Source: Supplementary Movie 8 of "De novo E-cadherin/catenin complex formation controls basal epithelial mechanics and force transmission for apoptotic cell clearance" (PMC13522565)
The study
The authors film living zebrafish embryos at blastula to gastrula stages to ask how the outer surface epithelium deals with dying cells, and whether the adhesion receptor E-cadherin has a part in this. Apoptosis is induced in some embryonic progenitor cells by mosaic expression of the pro-apoptotic protein Bax (Bax+ cells). E-cadherin is reduced with a morpholino (MO).

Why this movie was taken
To follow F-actin in single epithelial cells in the presence of Bax+ cells, in control and E-cadherin MO embryos. Cyan: epithelial F-actin (Lifeact-GFP; the exact transgenic line is not stated for this movie). Red: Bax+ apoptotic cells (membrane marker Lyn-tdTomato). Confocal fluorescence. The movie opens with a title card; the last frame is a single two-colour panel without a condition label, so the two conditions probably follow one another, but this is unsure. The printed clock is probably h:min:s and reads 01:02:10 in the last frame; it may restart between clips. Frame interval and scale bar length are not given.

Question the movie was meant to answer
How does F-actin in epithelial cells behave around apoptotic cells, and does it differ between control and E-cadherin MO embryos?

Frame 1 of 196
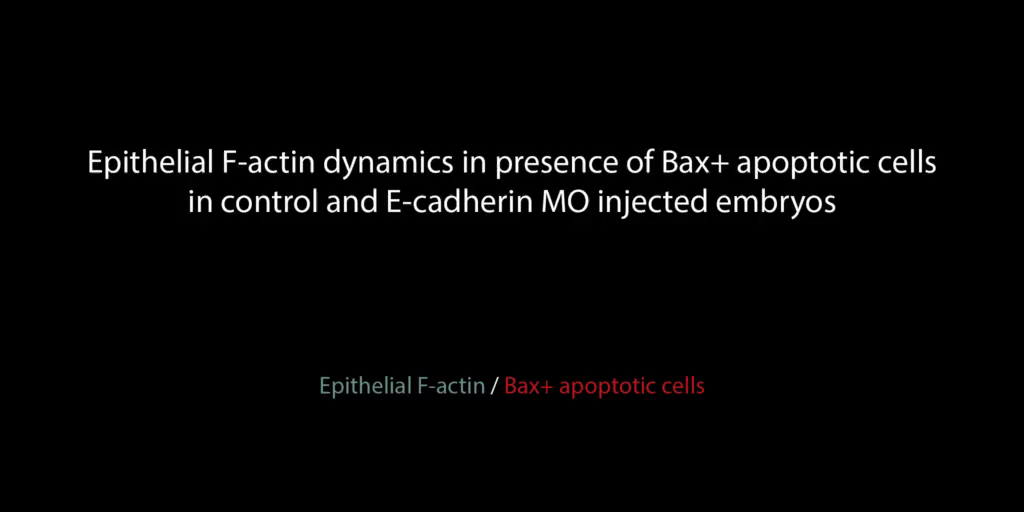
The system is the outer covering of the early zebrafish embryo, the enveloping layer, a thin sheet of flattened epithelial cells sealed to each other by junctions and lying over loosely packed embryonic progenitors. Professional phagocytes such as macrophages have not yet formed at blastula and gastrula stages, so dying progenitors have to be cleared by other cells. Earlier work has shown that this epithelium can do the job, extending actin-driven protrusions from its basal side, including phagocytic cups that engulf apoptotic targets. Cups of this kind need branched actin polymerization to push membrane around the target, and a receptor to hold it and signal to the cytoskeleton.

Here Bax permeabilizes mitochondria in a mosaic of progenitors and so triggers caspase-driven death; Lyn-tdTomato outlines their membranes, while Lifeact-GFP reports F-actin in the epithelial cells. Reducing E-cadherin asks whether this adhesion receptor helps the epithelium grip its targets or organize actin against them. A morpholino could also act indirectly, because E-cadherin supports epithelial junctions and progenitor cohesion too.

No cells are visible yet: the opening card only names the two labels and the control and E-cadherin MO conditions, so the starting state of the epithelium and its targets remains unknown.

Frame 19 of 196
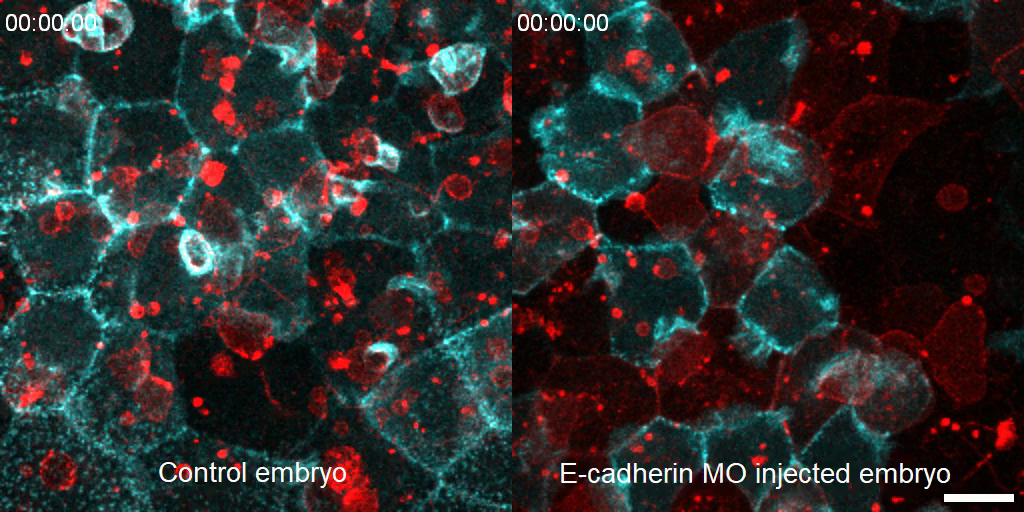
The control epithelium is already handling dying cells when the recording starts. Its F-actin runs along cell-cell junctions and also builds dense structures at Bax+ material: a closed ring around one small fragment, open crescents against others, and actin shells around several larger bodies. These probably represent different stages of engulfment, with branched actin pushing membrane around the target and the ring being a sealed or nearly sealed cup. One time point cannot give their order, though, or prove internalization.

In the E-cadherin MO embryo, epithelial cells still polymerize actin, but it lies in broad, ruffle-like patches at cell margins and over larger Bax+ cells, with no comparably compact ring. One possible reading is that the actin machinery works but is poorly focused on targets, though weakened junctions could also produce loose edges. Lifeact labels only some cells, especially here, so dark areas need not be gaps in the epithelium or lack F-actin.

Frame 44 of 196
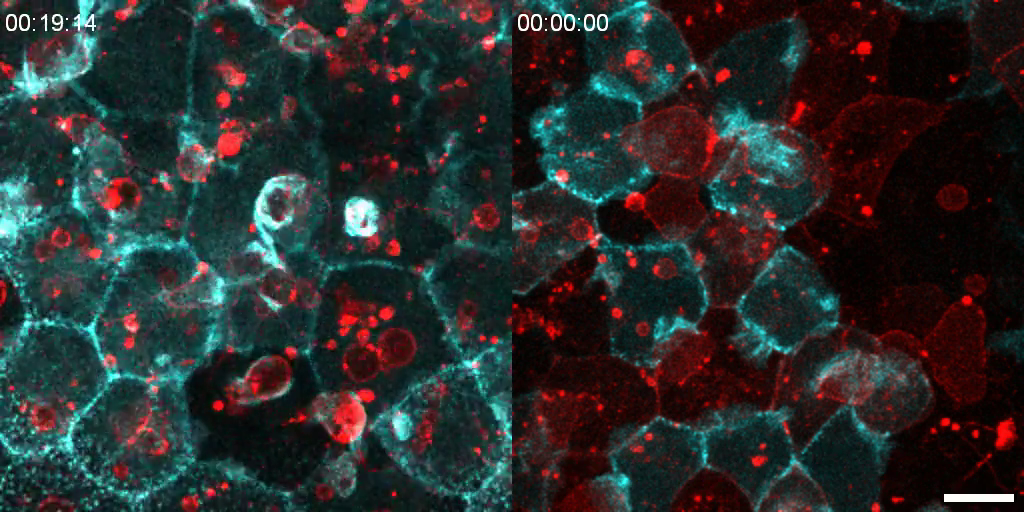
The control epithelium keeps its junctional network while rebuilding actin at Bax+ material within minutes, as expected if branched filaments assemble at a contact and are then dismantled. The compact ring does not last: it has collapsed into a small clump by about 1.5 min, and its region holds diffuse actin by 7 min and a dense, ruffled clump with a hollow at 13 min.

One target can be followed through a whole coating. A Bax+ body in a neighbouring cell has only patchy actin at 13 min, gains a rim by 15 min, is enclosed at 16 min and wears a thick ring with a small hollow at 18 min. By 19 min this is a dense ball that still carries the membrane marker, so a compact actin ball can be a tight coat around a target. Nearby, a thick crescent with a trailing strand hugs another body at 19 min. Bax+ bodies remain abundant, so clearance is not shown.

Some actin shells may not be epithelial cups. An actin-rimmed Bax+ body changes shape and position within the outline of a Lifeact-poor epithelial cell, so its actin may be the dying cell's own cortex or a neighbour's protrusion.

The E-cadherin MO panel is held at time zero, so its dynamics remain untested.

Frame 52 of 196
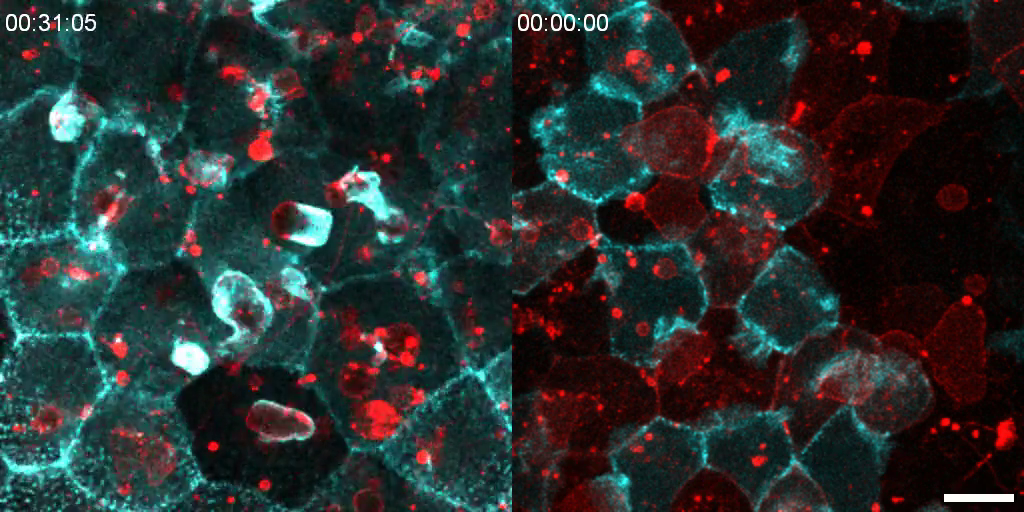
The control epithelium cycles an actin coat around what is probably one Bax+ body: a ring is present at about 21 min, it opens by 24 min into a ruffle on one side with the body exposed, a crescent builds from 25 min, and the ring is complete again at 28 to 30 min. At 31 min the actin forms a short sleeve, and the body's bare end emerges about one body radius from where the ring stood. The sleeve may be a cup tilting into view, which means a ring can be an open cup seen end-on. It may instead be a coat slipping or contracting toward one pole and squeezing the body forward.

Nearby, broad ruffled sheets condense over 6 to 8 min into a ring, then a dense ball, consistent with branched actin being drawn together, probably by contraction. The membrane marker coincides with this ring and ball, so Bax+ material is probably inside, although no separate outline is resolved and capture stays uncertain.

The actin rim in the Lifeact-poor cell fades around 25 min and returns as the body elongates; its owner remains unclear. The E-cadherin MO panel is still held at time zero.

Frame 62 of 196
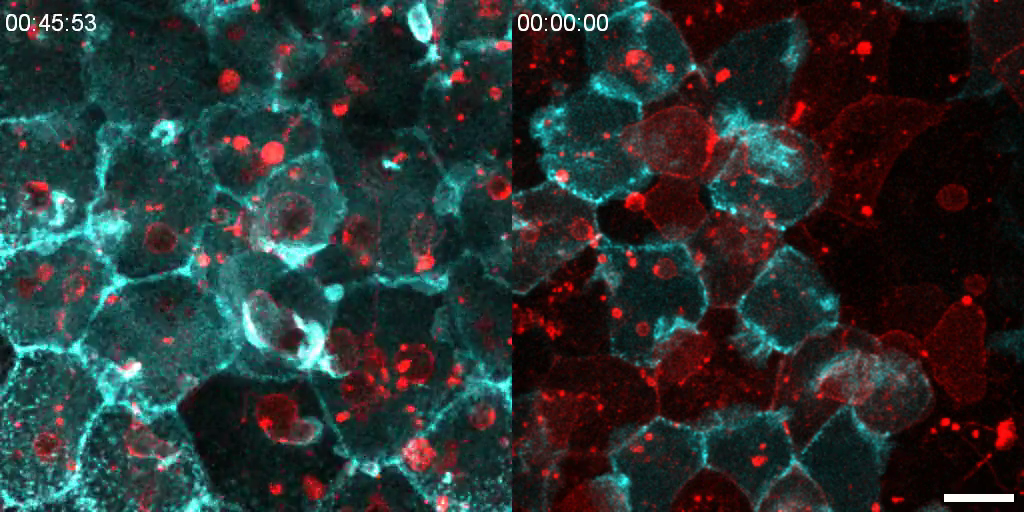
The control epithelium assembles and strips actin around the same targets within minutes, so actin marks a passing state and not a one-way step toward capture. The sleeve slips to one face of its Bax+ body by about 33 min while the body moves away from it, leaving a crescent at 34 min. The body is then nearly bare from 36 to 40 min, gains a bright closed ring by 43 min and is bare again by 44 min, still within one cell's outline. A ring is therefore not always a later cup stage than a crescent. Such repeated coating resembles the Arp2/3-dependent actin flashes known on macrophage phagosomes holding a fungus (PMC2920849), though repeated grip attempts could look similar.

Alongside it, another coat draws out a tail at 34 to 36 min and is gone by 37 min, when a round, bare Bax+ body lies there. To one side, a Bax+ body loses its actin patch by 35 min and stays round and uncoated for 10 min, probably an engulfed phagosome. A large cup below instead condenses, ruffles and reopens, still hugging Bax+ material.

The body in the Lifeact-poor cell also gains and loses its rim, which suggests a similar process, but its owner remains unclear. The E-cadherin MO panel is still held at zero.

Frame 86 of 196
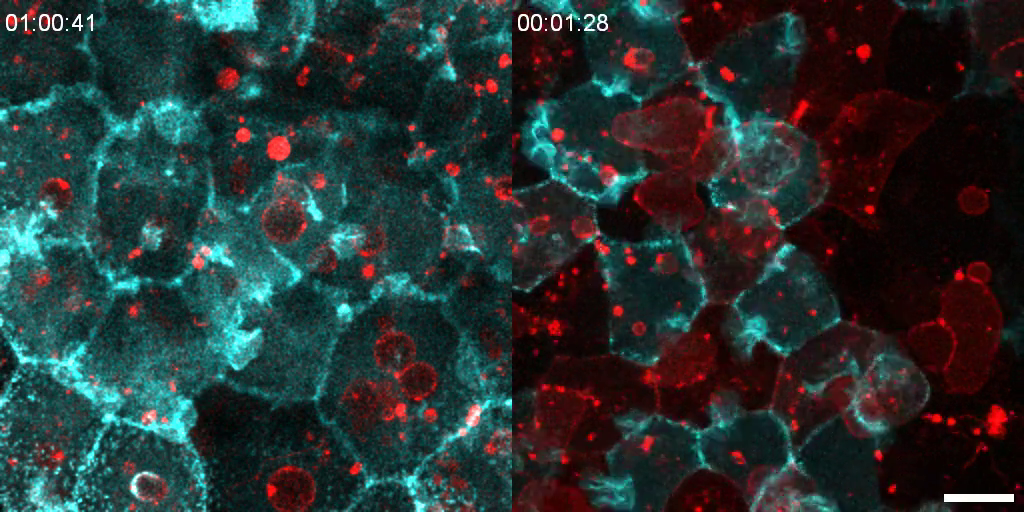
The control epithelium builds actin coats and removes them within minutes, leaving rounded bodies. The large cup folds into a clump by about 50 min and only a shred remains at 52 min. In the neighbouring cell a crescent appears on one body at 47 min, is a closed ring from 49 to 52 min, and is gone at the next time point, 53 min; smooth, bare Bax+ bodies remain, and one probably wore that ring. The body in the Lifeact-poor cell gets a rim once more at 47 min and then stays bare and round, which fits a phagosome in that cell. Bax+ bodies still persist at 61 min, so degradation is not shown.

Control cells also push ruffled sheets past their margins over neighbours, so ruffles are not peculiar to the MO. In earlier work such basal protrusions also push dying cells around; that role is untested here.

The MO clip has now started. Within about 1.5 min its patches reshape into curved ruffles over large Bax+ cells, so actin assembly remains active with E-cadherin reduced. No compact, bright ring is evident yet, but this is too brief to judge capture.

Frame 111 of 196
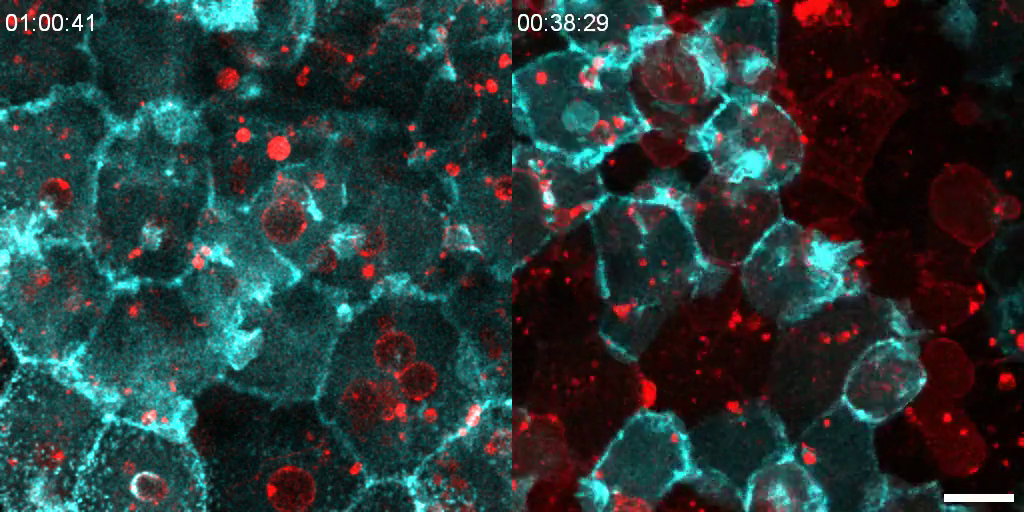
The MO epithelium assembles actin vigorously and does find its targets, but it does not close around a large one. From about 10 to 38 min one cell keeps a fan of folded actin spread over a single large Bax+ cell at its margin. From 13 min the fan covers about half of the target's face but at most half of its rim, whereas control rings close all the way round. This fits sustained Arp2/3-type protrusion that fails to advance past the target's edge, though the mechanism is a guess. The neighbour's ruffle, which first overlies a faint Bax+ outline, shifts to the opposite margin by about 32 min and condenses into a clump without clear Bax+ content.

Smaller targets still gain coats: one fragment has a compact actin coat at 7 min that is gone by 13 min, and another body is ringed at 26 min. Between about 25 and 30 min thick actin also curls most of the way around a mid-sized, marker-positive body before collapsing. MO cells can therefore focus actin, so any defect is partial and may depend on target size.

A closed rim persists around a rounded cell with weak Bax+ marker. It is continuous with the neighbours' junctional actin and sprouts ruffles, so it is more likely that Lifeact-positive cell's own cortex than a cup. The control panel is held at its end, giving no new comparison.

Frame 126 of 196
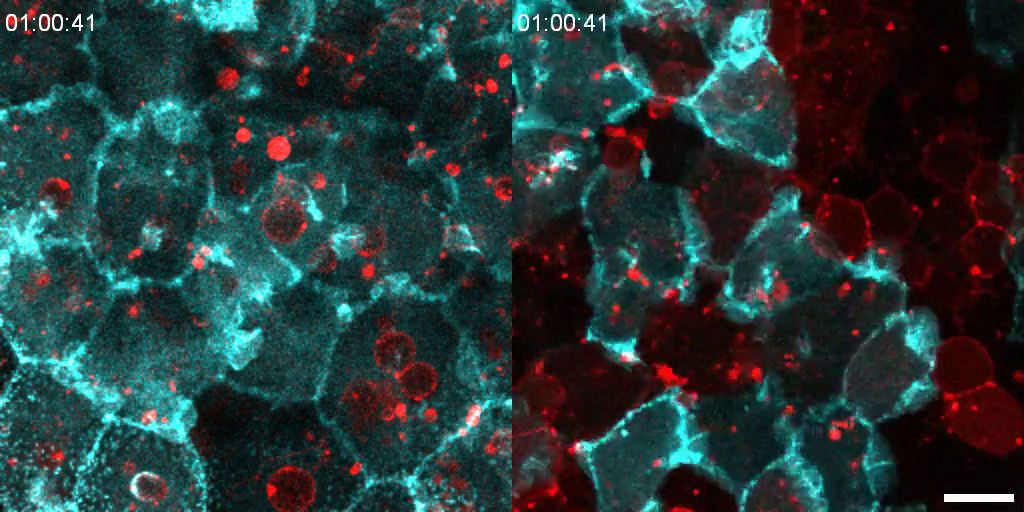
The MO epithelium ends its long attempt on the large Bax+ cell without engulfing it. The fan still lies over that target until about 50 min, condenses to a wedge and then a clump by 53 min, and leaves the target almost uncovered at the cell's margin by 55 min. The cell meanwhile raises a ruffle on its opposite margin by 56 min. So actin assembly is redirected, not exhausted, and the outcome fits a protrusion that cannot encircle or hold a large target. In the cell above, a clump opens into a crescent and loops, then fades by 61 min without an obvious captured body.

A small fragment behaves differently. Within another epithelial cell's outline it is coated at 41, 46, 49, 55 and 59 min and bare at 47, 50, 53, 58 and 61 min. Repeated coating is thus not peculiar to the control, and it fits a phagosome, so small-fragment uptake may survive the knockdown.

A Bax+ cluster at a cell margin gathers curved actin patches from about 41 to 56 min. By 61 min it is largely bare, which fits failed grip, though coat shedding after uptake by a neighbour is possible.

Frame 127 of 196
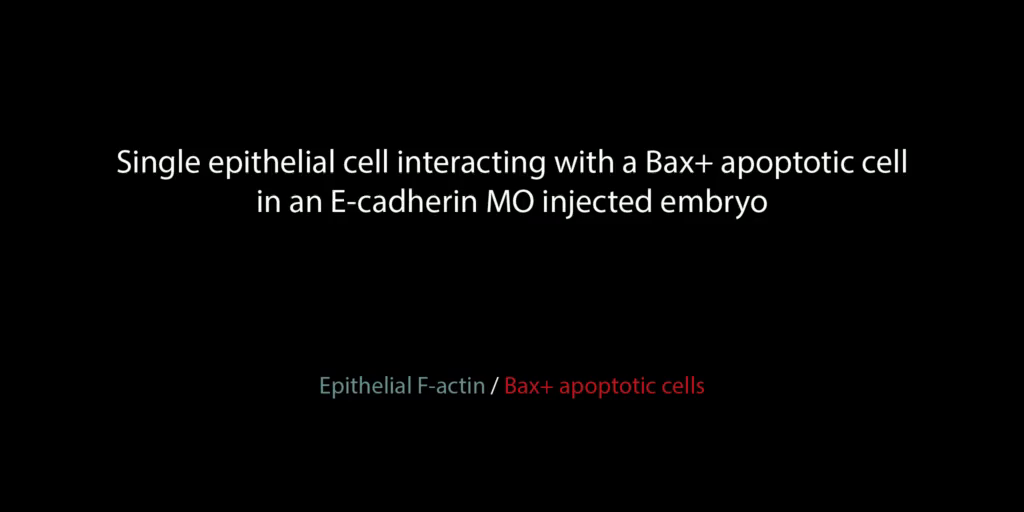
The epithelium shows nothing new here, because a card ends the side-by-side comparison and announces one epithelial cell meeting one Bax+ cell in an E-cadherin MO embryo. The wider view left a specific problem: MO cells polymerize actin vigorously and sometimes coat small fragments, yet few of their large ruffles resolve around a Bax+ body.

A single pair can help separate the possible causes. If E-cadherin mainly provides grip, the epithelial cell should still gather actin at the contact, but the target should slip away as the protrusion advances or retracts. If the receptor mainly guides the cytoskeleton, actin should build beside or over the target without closing around it. A coat that closes and then clears from a rounded body held within the cell would instead suggest that uptake can survive the knockdown. These are predictions, and one chosen cell cannot show how often each outcome occurs.

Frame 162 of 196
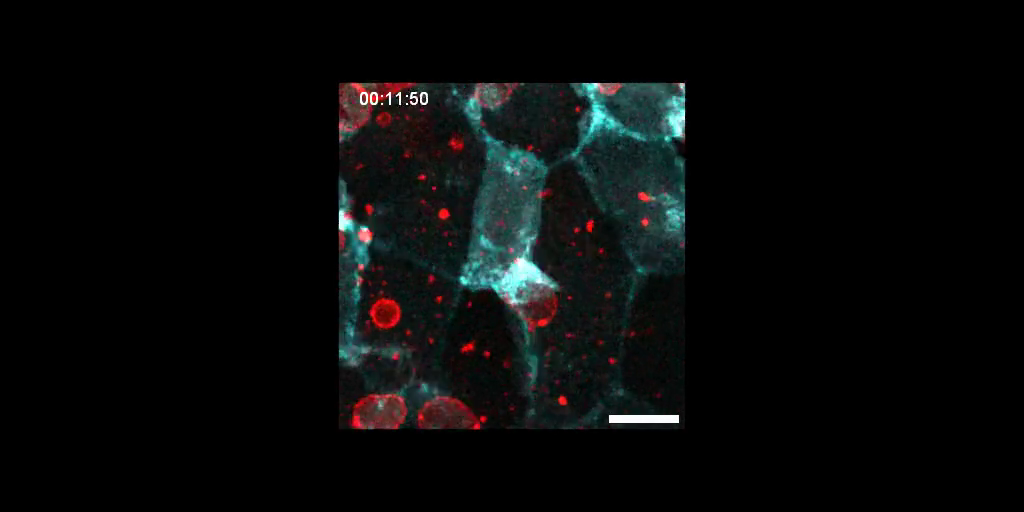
The E-cadherin-depleted epithelial cell still responds to its dying neighbour by gathering actin at the contact, but its protrusion has not closed around the target. At about 1.5 min the Bax+ cell lies against the corner of the epithelial cell with only patchy actin between them. By 9 min a pleated, fan-like actin sheet covers roughly the near half of the target. At about 10 min a broad ruffle rises beside and beyond the near side of the target, and by 12 min it has condensed into a dense wedge at the contact, leaving the far side bare.

This rapid spread and collapse probably reflects branched actin assembly followed by retraction or contraction. Target sensing and actin recruitment therefore survive the knockdown, while coordinated advance around the target seems poor. The Bax+ cell stays at the corner and is not drawn in, so poor grip is also possible. Without a matched control pair, a slow but otherwise normal attempt on a large target cannot be excluded.

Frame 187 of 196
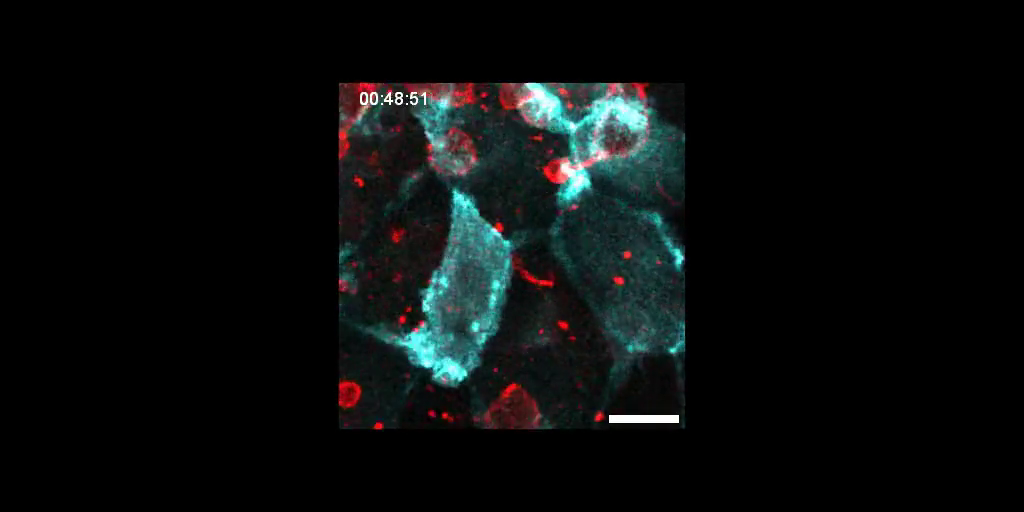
The E-cadherin-depleted epithelial cell loses its target: it keeps making actin at the contact, never closes it around the Bax+ cell, and the two separate. From about 16 to 19 min the dense wedge gives way to a ruffle that projects from the cell's flank, beside the target and not over it, with only a diffuse veil on the Bax+ cell. The ruffle has collapsed back onto the flank by 21 to 22 min and shrinks to a small patch by 31 min, when faint actin still touches the target's near rim. Only a thin strand links them at 35 min. By 37 min the Bax+ cell is bare and detached, and it lies farther away at 43 and 49 min.

This weakens the slow-but-normal alternative for this pair and fits poor grip plus misdirected branched actin. Movement of the surroundings is a strong partner, though: between about 27 and 46 min another, untouched Bax+ body on the cell's other side travels the same way, roughly three quarters as far as the target, while the epithelial cell shifts less than half as far. The target may thus have been carried off once nothing held it.

The epithelial cell is not exhausted, since actin persists along its margins and thickens at the corner away from the target. Another large Bax+ cell acquires a thick actin shell among neighbouring cells by 49 min, so large targets can still recruit actin; its capture is unproven.

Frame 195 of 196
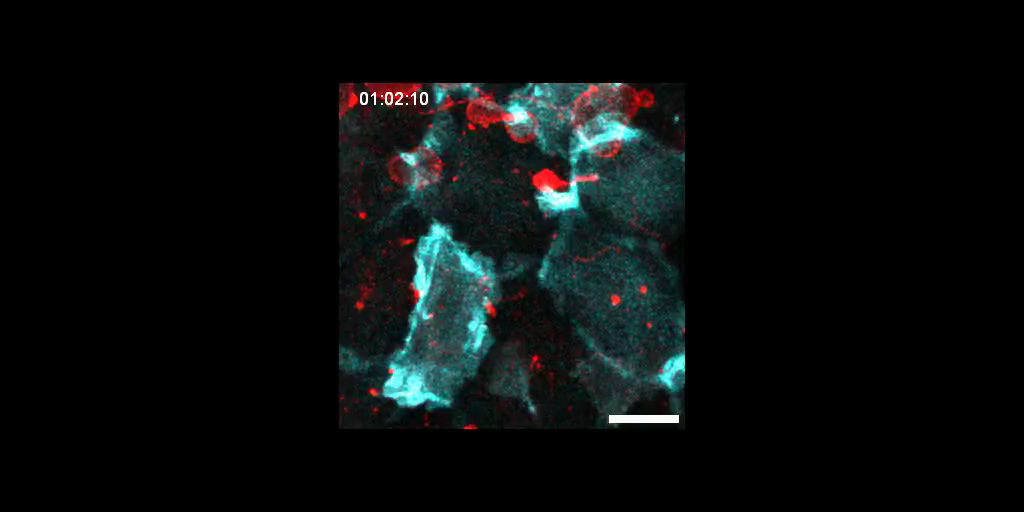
The E-cadherin-depleted epithelial cell stays active after losing its target, but it spends its actin on its own margins. A dense ruffle persists at the corner away from the lost contact. Folds and short spikes push out beside small Bax+ fragments on one flank at 56 to 59 min and are withdrawn by 62 min without visibly enclosing them, which suggests brief, unproductive protrusion.

Neighbours also recruit actin without clearly completing a cup. The large Bax+ cell keeps its thick shell until about 56 min, then is largely bare by 62 min with a band along one side; failed grip or shedding after uptake could both explain this. A stalked Bax+ body has dense actin against one face throughout, leaving the other exposed.

Two small, uncoated Bax+ spots stay within the outline of another epithelial cell, so small fragments may still be taken up, although depth is unresolved.

Overall, actin recruitment survives the knockdown while its organization around large targets looks impaired. Without a matched control pair or rescue, E-cadherin's direct role remains an inference.

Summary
The enveloping layer, the embryo's outer epithelium, meets dying progenitors with rapidly remodelled actin. In the control (0 to 61 min), cells build crescents, closed rings and a sleeve-like coat around Bax+ bodies. One body goes from patchy actin at 13 min to a ring at 18 min and a dense ball at 19 min. Another, probably one body, is ringed at 28 to 30 min, slips out of a sleeve at 31 to 33 min, is nearly bare at 36 to 40 min, ringed at 43 min and bare at 44 min. By the end several smooth, uncoated bodies lie within cell outlines, as expected of phagosomes.

With E-cadherin reduced (0 to 61 min), cells still polymerize actin and find targets. One keeps an actin fan over about half the face of a large Bax+ cell from about 13 to 50 min, never rings it, and leaves it almost uncovered by 55 min. A small fragment is coated and stripped repeatedly from 41 to 61 min. In the single-pair clip, a fan covers half of a Bax+ cell at 9 min and collapses into a wedge at 12 min. The target is detached by 37 min, while the epithelial cell keeps ruffling at other margins through 62 min.

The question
The movie answers this partly. Control actin forms compact coats that close all the way around Bax+ bodies and are then stripped away (frames 41 to 67). Morpholino cells recruit actin to targets, but on large ones it stays a broad, open sheet (frames 92 to 122), and the single pair separates without engulfment (frames 144 to 187). The difference is one of closure and hold more than of sensing or actin assembly. It is not absolute: control cells also ruffle, and morpholino cells coat small fragments. Targets are also larger in the morpholino field, so closure and target size are confounded. One field per condition, unresolved depth, mosaic Lifeact and no matched control pair or rescue leave frequency, uptake and E-cadherin's direct role open.

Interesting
1. Actin coats come and go on the same target in both conditions: on control bodies, and five times in 20 min on a morpholino fragment. This could be phagosomal actin flashing, as on macrophage phagosomes holding a fungus (PMC2920849), or repeated grip attempts. I am fairly sure of the cycling on the fragment, moderately sure of target identity in the control. Faster volumetric imaging with a phosphoinositide or pH reporter would tell sealed phagosomes from open cups.

2. Both morpholino cells followed closely cover about half of a large target, condense their actin, lose hold and ruffle elsewhere. Adhesion may be needed to advance past the target's edge, or to keep the target in place: in the single pair, an untouched Bax+ body drifts the same way, so the target may simply be carried off. I am fairly sure of the sequence, unsure of its cause. Reducing E-cadherin only in the epithelium or only in targets, with Rac activity reporters and rescue, would help.

3. Bax+ cells in the morpholino field are often large, whereas control bodies are mostly smaller; a whole-embryo movie from the same study shows the same contrast. They may fragment less, be at an earlier death stage, or stay large because they are not consumed. Some angular ones here could be labelled epithelial cells. I am fairly sure of the size difference, unsure of its cause. A caspase reporter, an epithelial marker and size-matched targets would test this.

